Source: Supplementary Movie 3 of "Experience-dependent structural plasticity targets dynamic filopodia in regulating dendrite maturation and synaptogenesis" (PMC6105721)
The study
The authors image ventral lateral neurons (LNvs), whose dendrites receive synapses from the larval photoreceptor axons, at several larval ages and under different light conditions or genetic changes, and measure branch behaviour, synaptic contacts and dendrite size.

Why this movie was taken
It is one of a series of larval ages in normal conditions; this one is 72 h after egg laying (AEL), raised in 12 h light:12 h dark (LD). One LNv in a brain explant is labelled with membrane CD8:GFP (shown in red; FLP-out labelling driven by pdf-Gal4). White spheres mark branch tips, placed by hand and tracked in 3D. Coloured lines are the tip tracks, coloured by time (blue early, red late), and are overlaid from the first frame. Single panel; two-photon stacks shown as maximum projections, 1 min per frame, ten time points played twice (20 frames). The printed clock runs 0:00:00 to 0:00:09; its last digits appear to count minutes. Scale bar 5 µm.

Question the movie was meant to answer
Over about ten minutes at this age, do the dendrite's branch tips change position, and if so how many, how far and in which direction?

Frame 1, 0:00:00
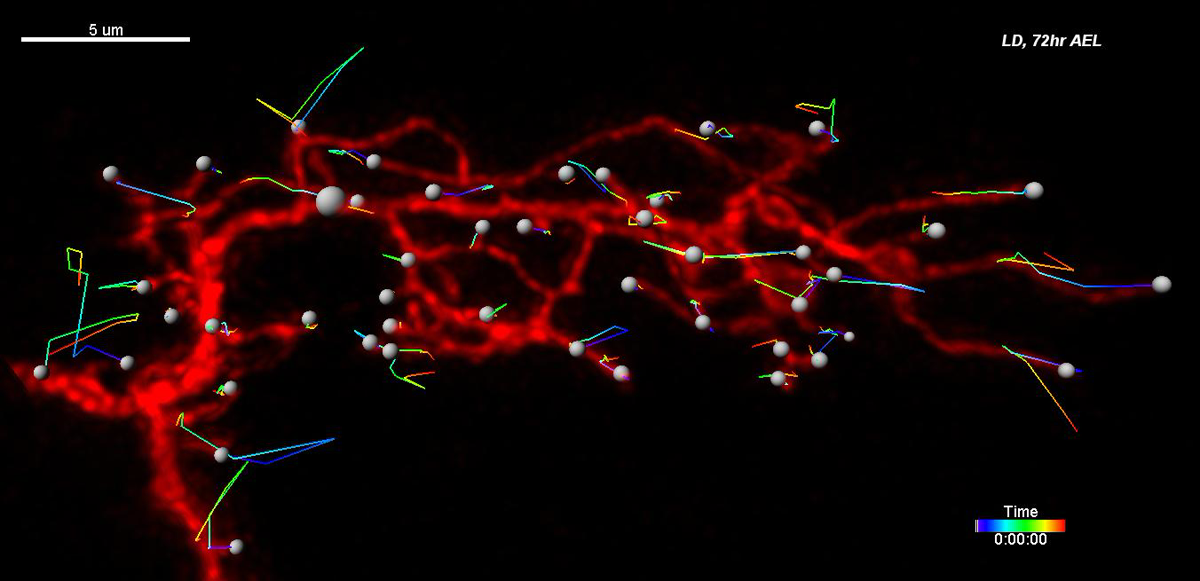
This dendrite belongs to a ventral lateral neuron, a PDF-expressing clock neuron. In the larval wiring diagram these neurons receive synapses from both photoreceptor types of Bolwig's organ (PMC5577918). Membrane CD8:GFP outlines the one labelled cell: a thick stem enters, turns and divides into main branches that carry finer side branches, some looping across the target field. A second thick process leaves the stem's base away from the arbor; it may be the axon, but nothing here identifies it. The photoreceptor axons and synapses are unlabelled, so contacts cannot be seen. In other developing neurons, thin terminal branches extend and retract through actin assembly and disassembly, sampling possible partners, and contact can stabilise some of them. The experiment asks how much of that exploration persists at 72 h AEL.

At time zero the arbor is already elaborate, with roughly 45 marked tips, most on short twigs close to the main branches and a few on long, thin processes at the far end. A single time point cannot show which tips are growing. The overlaid tracks, however, already summarise the ten minutes: many stay within about a micrometre, while a minority span several, including far-end tips whose paths lead back toward the arbor. This suggests a mixed population, with mobile tips on a persistent scaffold. Small displacements may partly reflect hand placement or tissue drift.

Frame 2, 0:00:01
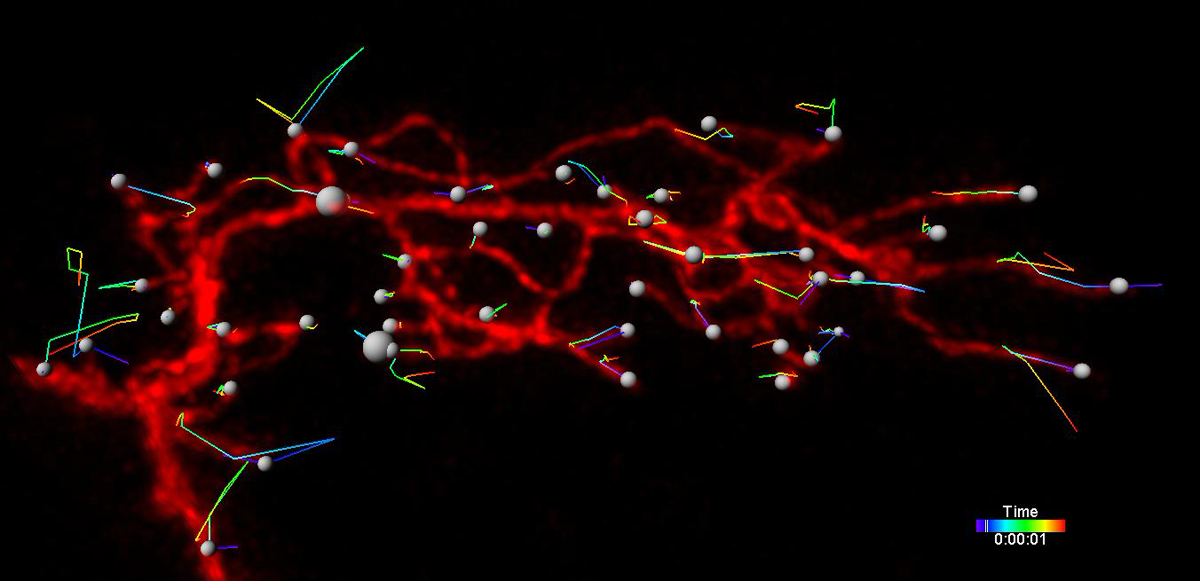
Within the first minute, this LNv moves a minority of its terminal twigs in both directions while its stem and main branches keep their course. The middle far-end process retracts about 1.3 µm toward the arbor, as its neighbour below extends roughly half a micrometre. Near the stem, a faint twig lengthens by about 1.3 µm into the surrounding neuropil, whereas the tip beside the lower stem draws in by nearly 1 µm. Another tip, below the mid-arbor branches, shifts about 1.5 µm outward. Most others move less than about half a micrometre.

Opposite movements in nearby twigs argue against whole-explant drift and suggest that each tip is regulated locally. Speeds of 1–1.5 µm per minute fit actin-based protrusion and withdrawal known from other neurons, though CD8:GFP shows only membrane. The retracting twigs probably lacked stabilising contacts, but no synaptic marker tests that here. One interval cannot show whether these gains and losses will last.

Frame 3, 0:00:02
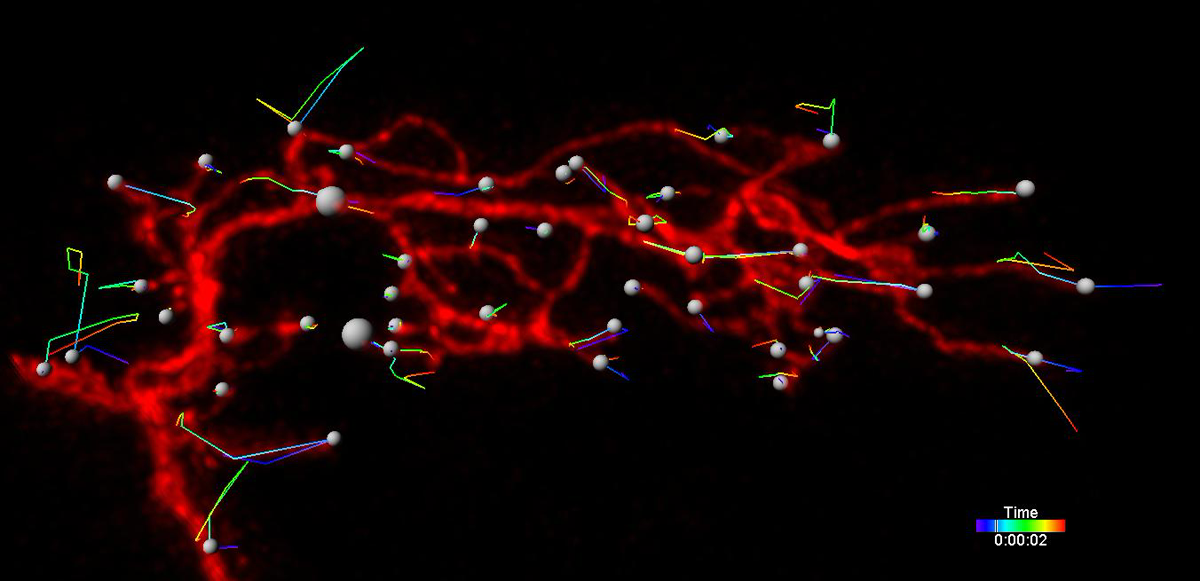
This LNv now moves some twigs faster, with neighbouring branches behaving differently. The faint twig near the stem extends about another 2.2 µm in the same direction, and a mid-distal tip advances about 2 µm toward the far end. The middle far-end process continues to withdraw by about 1 µm, and its lower neighbour reverses its half-micrometre gain by retracting roughly 1.5 µm; the upper far-end process hardly moves. Several mid-arbor tips shift by about 1 µm, while most others and the main branches stay nearly fixed.

Two consecutive minutes in one direction make the stem twig's growth and the middle process's withdrawal unlikely to be placement error. The lower process's reversal shows that extension can fail within a minute, and the stem twig's overlaid track predicts a return too. Probably each tip's actin network switches locally between assembly and disassembly, so thin twigs sample neuropil without remodelling the scaffold. Whether photoreceptor contact biases that switch is untested here.

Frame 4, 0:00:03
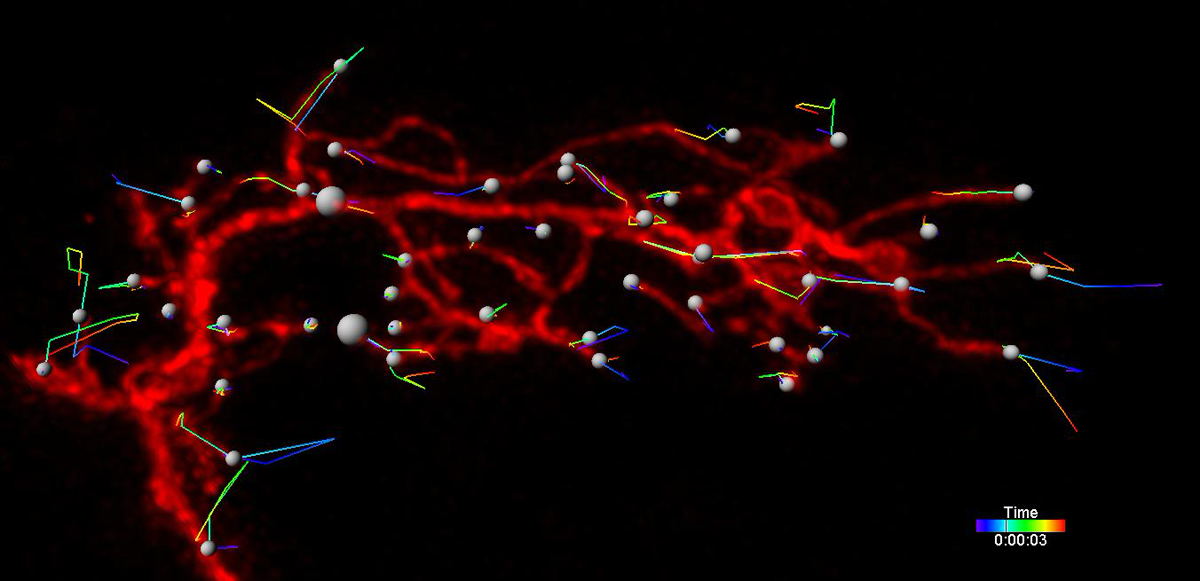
The LNv now gives up one exploratory twig while sending out two others. The stem twig, after gaining about 3.4 µm in two minutes, retracts about 3 µm in one, almost to its starting point, and its faint membrane disappears with it. Meanwhile, a twig above the stem's bend extends about 2.3 µm outward, with new membrane filling its path, and a second twig rises about 1.2 µm from the thick process at the stem's base, also with membrane behind its tip. The middle far-end process withdraws another 1.4 µm, the lower one about 0.7 µm, and the mid-distal tip begins to give back its gain. The upper far-end process, most other tips and the main branches hold their positions.

Such a fast, complete withdrawal suggests that the stem twig never gained a lasting anchor; actin disassembly or contractile pulling could both produce it. Growth and loss in one minute point to local control within a stable scaffold. One tip on the outer side of the stem's bend also draws back, its outermost membrane fading, though its 2.3 µm marker jump may overstate the loss. One mid-arbor marker runs 2.7 µm along a main branch, but membrane stays bright where it had been, so that is probably not a retraction.

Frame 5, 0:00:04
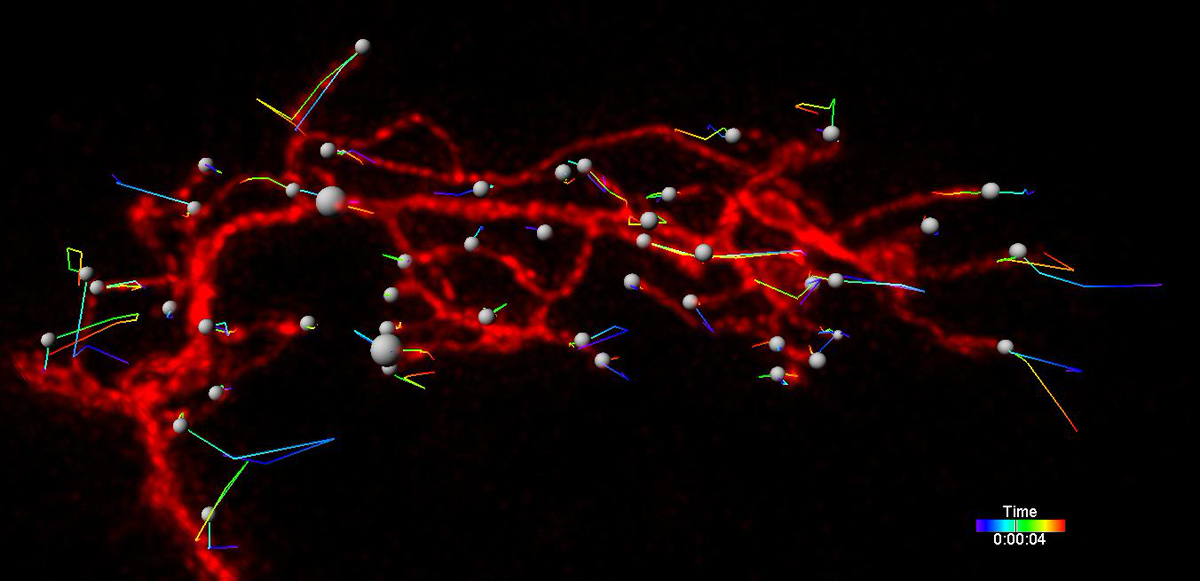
The LNv now withdraws several earlier extensions while other twigs advance. The stem twig loses another 1.9 µm or so and ends closer to the stem than it began, so it has given up pre-existing length as well as its recent gain. The mid-distal tip retracts about 2 µm, erasing its earlier advance. At the far end, the upper process, nearly still until now, draws back about 1 µm; the middle one keeps retracting, while the lower one slows. Meanwhile, the new twig on the thick process at the stem's base lengthens by another 1.3 µm, its membrane following the tip. A short side twig on the stem's outer side extends just over 1 µm, with membrane visible behind its tip, and the twig above the bend adds about 0.8 µm, roughly a third of its previous gain.

The main branches stay put, so turnover remains confined to terminal twigs. Probably the retracting tips have shifted toward actin disassembly or contraction, each on its own schedule, while the base twig keeps its protrusive machinery running. The tip that drew back on the outer side of the bend stays short, and its outer membrane has almost gone, so that retraction was real.

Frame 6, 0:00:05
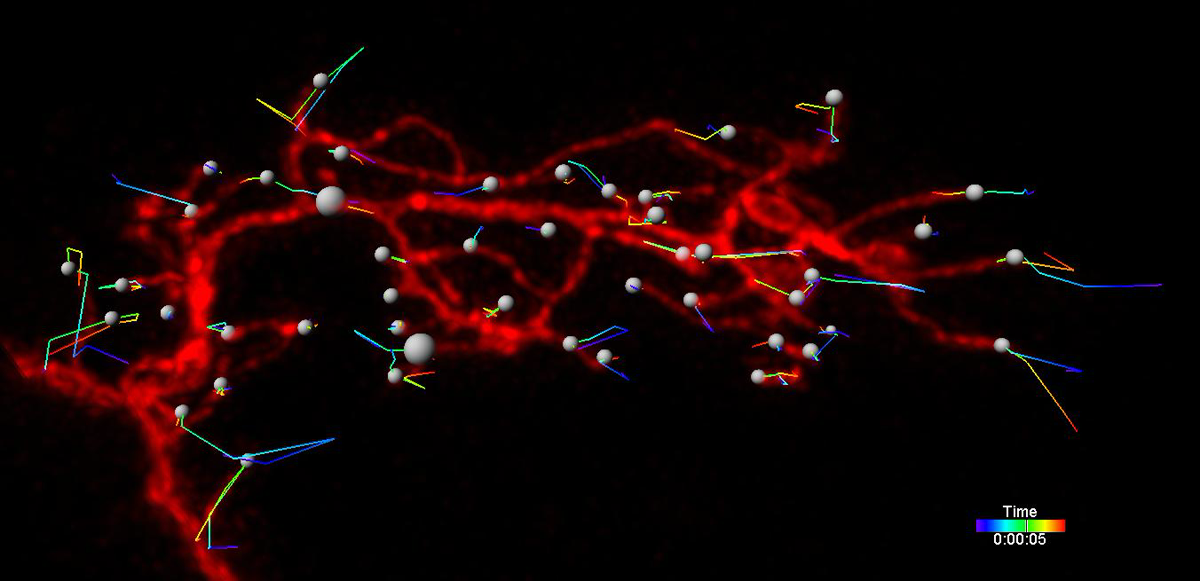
The LNv now reverses one of its largest extensions and starts two new ones near the stem, while its distal withdrawals nearly stop. The twig above the stem's bend gives back about 1.6 µm of its 3 µm gain, and membrane fades along the path it had filled. The outer stem twig returns part of its latest extension, and the stem twig slows to about 0.4 µm. Beside the lower stem, another tip grows about 1.9 µm outward, drawing a faint membrane streak behind it. On the thick process at the stem's base, a second tip advances about 2 µm past the standing twig, over dim membrane. Near the bend, a fine process that had run on to the main branch withdraws about 0.9 µm, opening a gap in its membrane. At the far end, the upper process still loses about 0.5 µm, while the middle and lower ones almost pause, both well short of their starting lengths.

Losing one extension after two minutes of growth again fits sampling without durable anchorage. The distal pauses could mean the processes have reached a more stable segment, a new contact, or simply a lull in actin disassembly; membrane GFP cannot distinguish these. The main branches remain in place.

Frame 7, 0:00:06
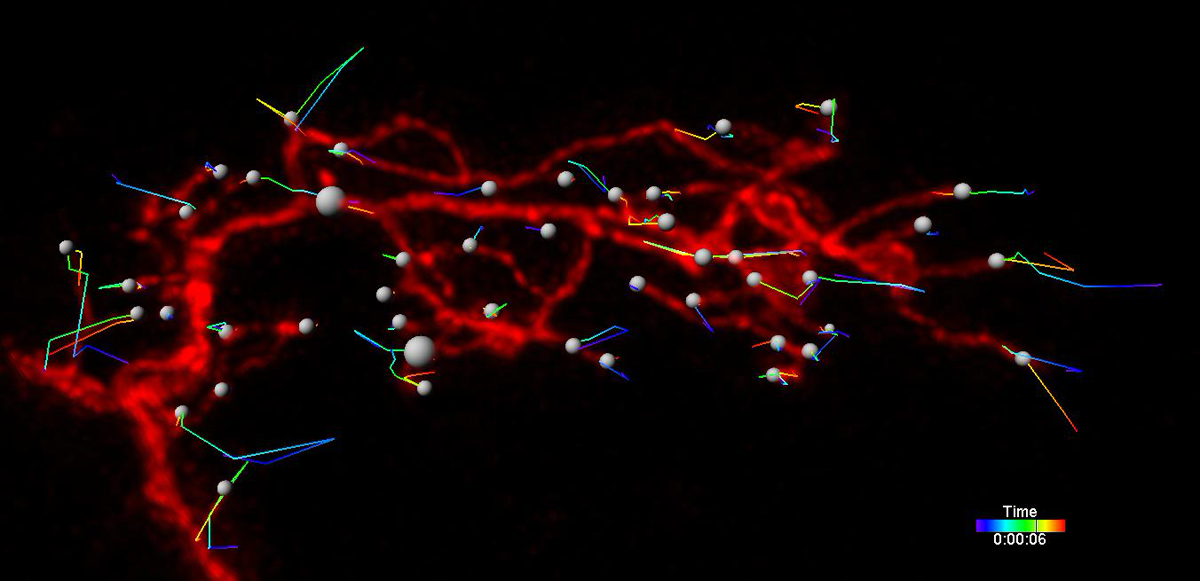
The LNv completes the withdrawal of one exploratory twig and begins to regrow a process it had been giving up. The twig above the stem's bend retracts about another 1.4 µm, to within roughly half a micrometre of its starting point. At the far end, the lower process reverses and extends about 0.7 µm, while the middle one retracts a further 0.6 µm or so and the upper one about 0.4 µm. The twig beside the lower stem gives back about half of its last extension, its membrane streak shortening with it. On the thick process at the stem's base, both twigs still advance by 0.6–0.8 µm, and the older one has now risen about 3 µm with membrane along its length. Several mid-arbor tips move 1–1.5 µm, though the crowded membrane there hides whether they are growing or shrinking.

The middle process's brief pause therefore looks like a lull rather than lasting anchorage. The lower process's regrowth shows that retraction is not a commitment to branch loss; probably its tip still holds, or can rebuild, an actin network capable of protrusion. The stem and main branches keep their course.

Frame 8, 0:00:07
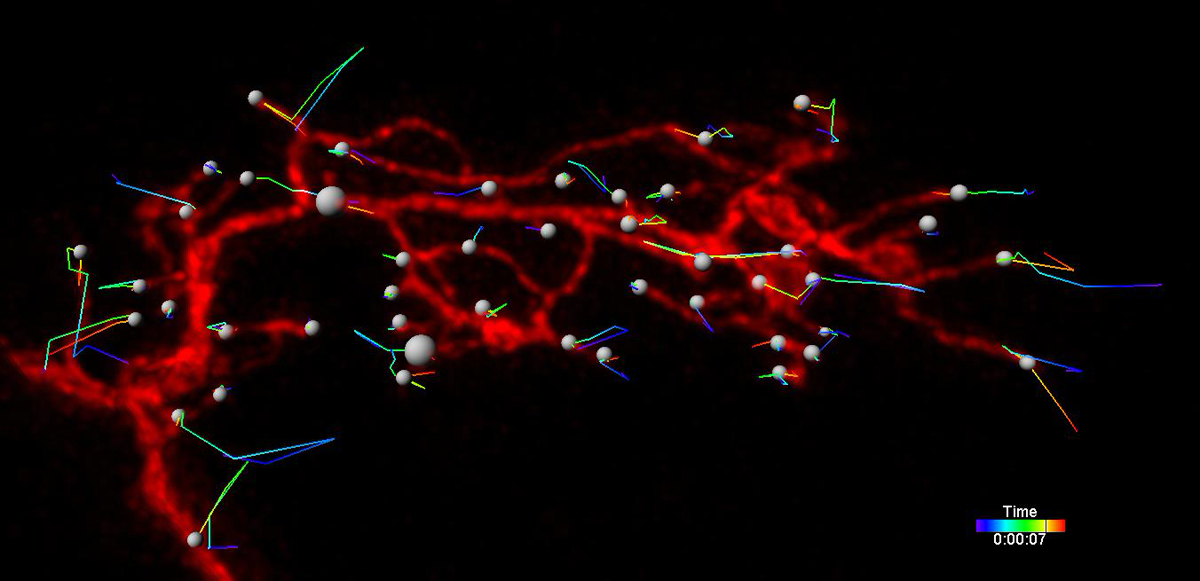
The LNv now re-extends the same terminal site in a new direction. The twig above the stem's bend, nearly fully withdrawn a minute ago, advances about 1.2 µm on the other side of its base, at roughly a right angle to its former path, with new membrane behind the tip. Meanwhile, the twig beside the lower stem retracts about 1.8 µm back against the stem, and the faint streak it had drawn out disappears.

The redirected growth supports local sampling: probably the base keeps its protrusive machinery after a failed extension, and actin assembly restarts on another side. A second filopodium-like twig from the same base would look identical. The two twigs on the thick process at the stem's base hold their new length instead, so not every extension is given up at once. At the far end, all three processes shift by no more than about 0.3 µm, so the middle one's withdrawal and the lower one's regrowth have both paused. Two tips among the crowded mid-arbor branches move 1–1.6 µm, but whether they grew or shrank is unclear. The scaffold holds.

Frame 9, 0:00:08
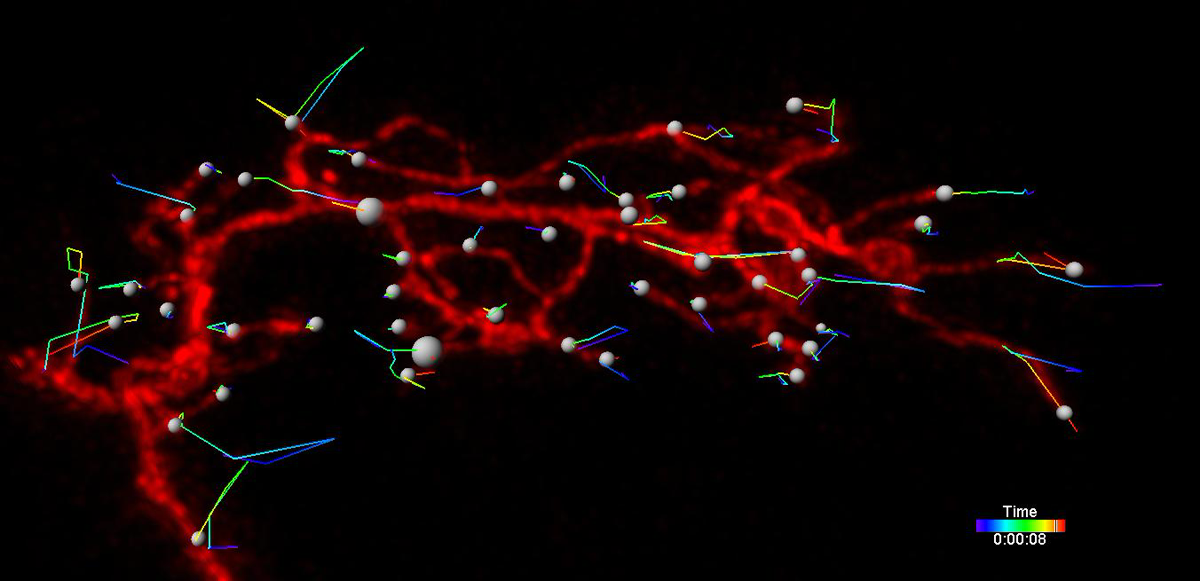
This LNv now regrows two of its far-end processes while giving up its newest proximal probe. The middle process, after losing nearly 5 µm and pausing, extends about 2.1 µm back outward, with faint membrane along its path. The lower one grows about 1.8 µm, recovering roughly its starting length but at a steeper angle, so it enters new neuropil. Their upper neighbour instead withdraws about 0.4 µm, which argues against a shared pull or drift. The redirected twig above the stem's bend retracts about 1.3 µm, nearly to its base, so its second direction has failed within a minute. Both twigs on the thick process at the stem's base shorten too, the older by about 1 µm and the newer by 0.6 µm, but most of their membrane remains.

The distal pause thus looks like a turning point between withdrawal and growth, rather than lasting stabilisation. Probably the shortened shafts remain as platforms where actin protrusion restarts, although membrane GFP cannot show this, and photoreceptor contact remains untested. Along the mid-arbor, one tip moves about 1 µm proximally, while most others and the main branches hold.

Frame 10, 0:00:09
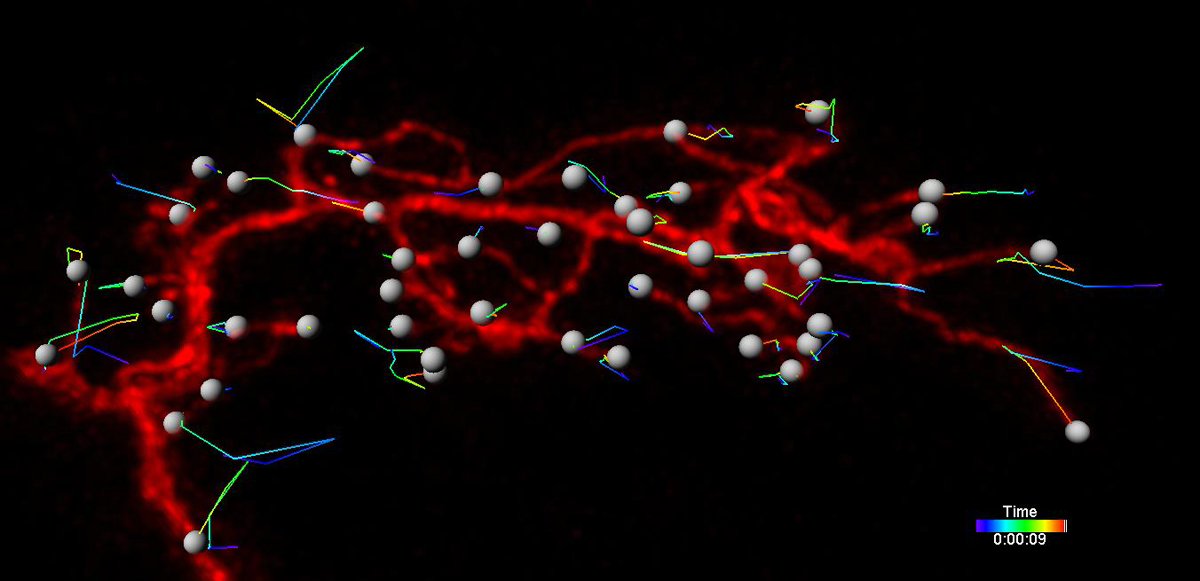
The LNv ends its ten minutes by partly undoing the latest regrowth: the middle far-end process gives back about 1.1 µm of its 2.1 µm gain, while the lower one extends another 0.7 µm along its new, steeper course, with membrane behind its tip. The upper process loses about 0.4 µm more. On the thick process at the stem's base, the newer twig retracts about 2.3 µm, almost to where it started, and its faint membrane fades; the older twig beside it recovers about 0.4 µm and still stands roughly 2.5 µm out. The twig above the stem's bend settles at its base, both of its probes lost.

Overall, the middle and upper far-end processes finish about 3–4 µm short, the lower one slightly longer but redirected, and the stem twig nearly 2 µm shorter. Most other tips end within about a micrometre or two of where they began, on unchanged main branches. At 72 h, then, this neuron shows local, mostly reversible tip exploration on a stable scaffold, with at least one new twig outlasting the recording. Established contacts probably help hold the quieter tips, but no synaptic marker tests that here.

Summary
This ventral lateral neuron keeps a stable scaffold of stem and main branches while a minority of its terminal twigs explore the neuropil. By 0:00:02 a twig beside the lower stem extends about 3.4 µm, then loses all of it and more by 0:00:04. A twig above the stem's bend grows about 3 µm by 0:00:04, withdraws by 0:00:06, probes a different direction at 0:00:07 and loses that too. On the thick process at the stem's base, one twig grows about 3 µm from 0:00:03 to 0:00:06 and mostly persists, while a second beside it grows from 0:00:05 and is lost by 0:00:09. A fine process near the bend withdraws from the main branch at 0:00:05. At the far end, the upper and middle processes retract, while the lower one shortens and then regrows. At 0:00:08 the middle and lower processes both extend about 2 µm; the lower enters new neuropil on a steeper course and the middle soon gives back about half. Nearby tips move oppositely, so each is probably controlled locally. Actin assembly and disassembly are the likely drive, as in other neurons, with contacts perhaps holding quiet tips, but neither is labelled here.

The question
Yes: tips change position. Of about 45 marked tips, roughly a dozen move 2 µm or more from their start at some point, some over faint or crowded membrane; most of the rest stay within 1–2 µm. The main branches shift by less than about 0.4 µm, so drift does not explain this. The largest clear displacements are about 3–5 µm; one mid-arbor marker also runs 4.7 µm along a main branch and back, but membrane remains where it left, so it is not counted as clear. Directions are mixed and often reverse, so net change understates motion. By 0:00:09 the upper and middle far-end processes and the stem twig are shorter, the lower process is redirected, and one base twig is longer. Frames 0:00:00, 0:00:02, 0:00:05, 0:00:07 and 0:00:09 show this best; the second playback adds no data. The movie answers clearly for this cell, but only partly for this age: it shows one neuron, with hand-placed tips. In the companion 96 h movie, also one cell, two long processes likewise withdraw about 4–5 µm, so such retractions are not peculiar to this neuron; single cells cannot rank the ages.

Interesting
First, one site above the stem's bend probes twice, at roughly right angles (0:00:02–0:00:08). It may be a lasting protrusion hotspot, or two separate twigs may share a base. In cortical neurons, Arp2/3 with the membrane-bending protein MIM is proposed to make such actin hot spots, which the Ena/VASP protein EVL elongates (PMC9998662). Confidence is moderate. Faster imaging with an actin reporter and tagged Ena or Arp2/3 would test this.

Second, the middle and lower far-end processes stop shrinking with shaft remaining, then regrow (0:00:05–0:00:08). Microtubules or synapses could set the stopping points. The reversal is clear, the cause a guess. Microtubule and synaptic markers imaged alongside the membrane, over longer periods, would show whether stops recur at marked sites.

Third, two neighbouring twigs at the stem's base have different fates: the older still stands at 0:00:09 while the newer is lost within about five minutes. A photoreceptor contact could have held the first, or it may simply not have retracted yet. The difference is clear, the cause a guess. Labelling the photoreceptor axons and a postsynaptic marker, and following twigs for an hour, would show whether contacted twigs outlive the others.

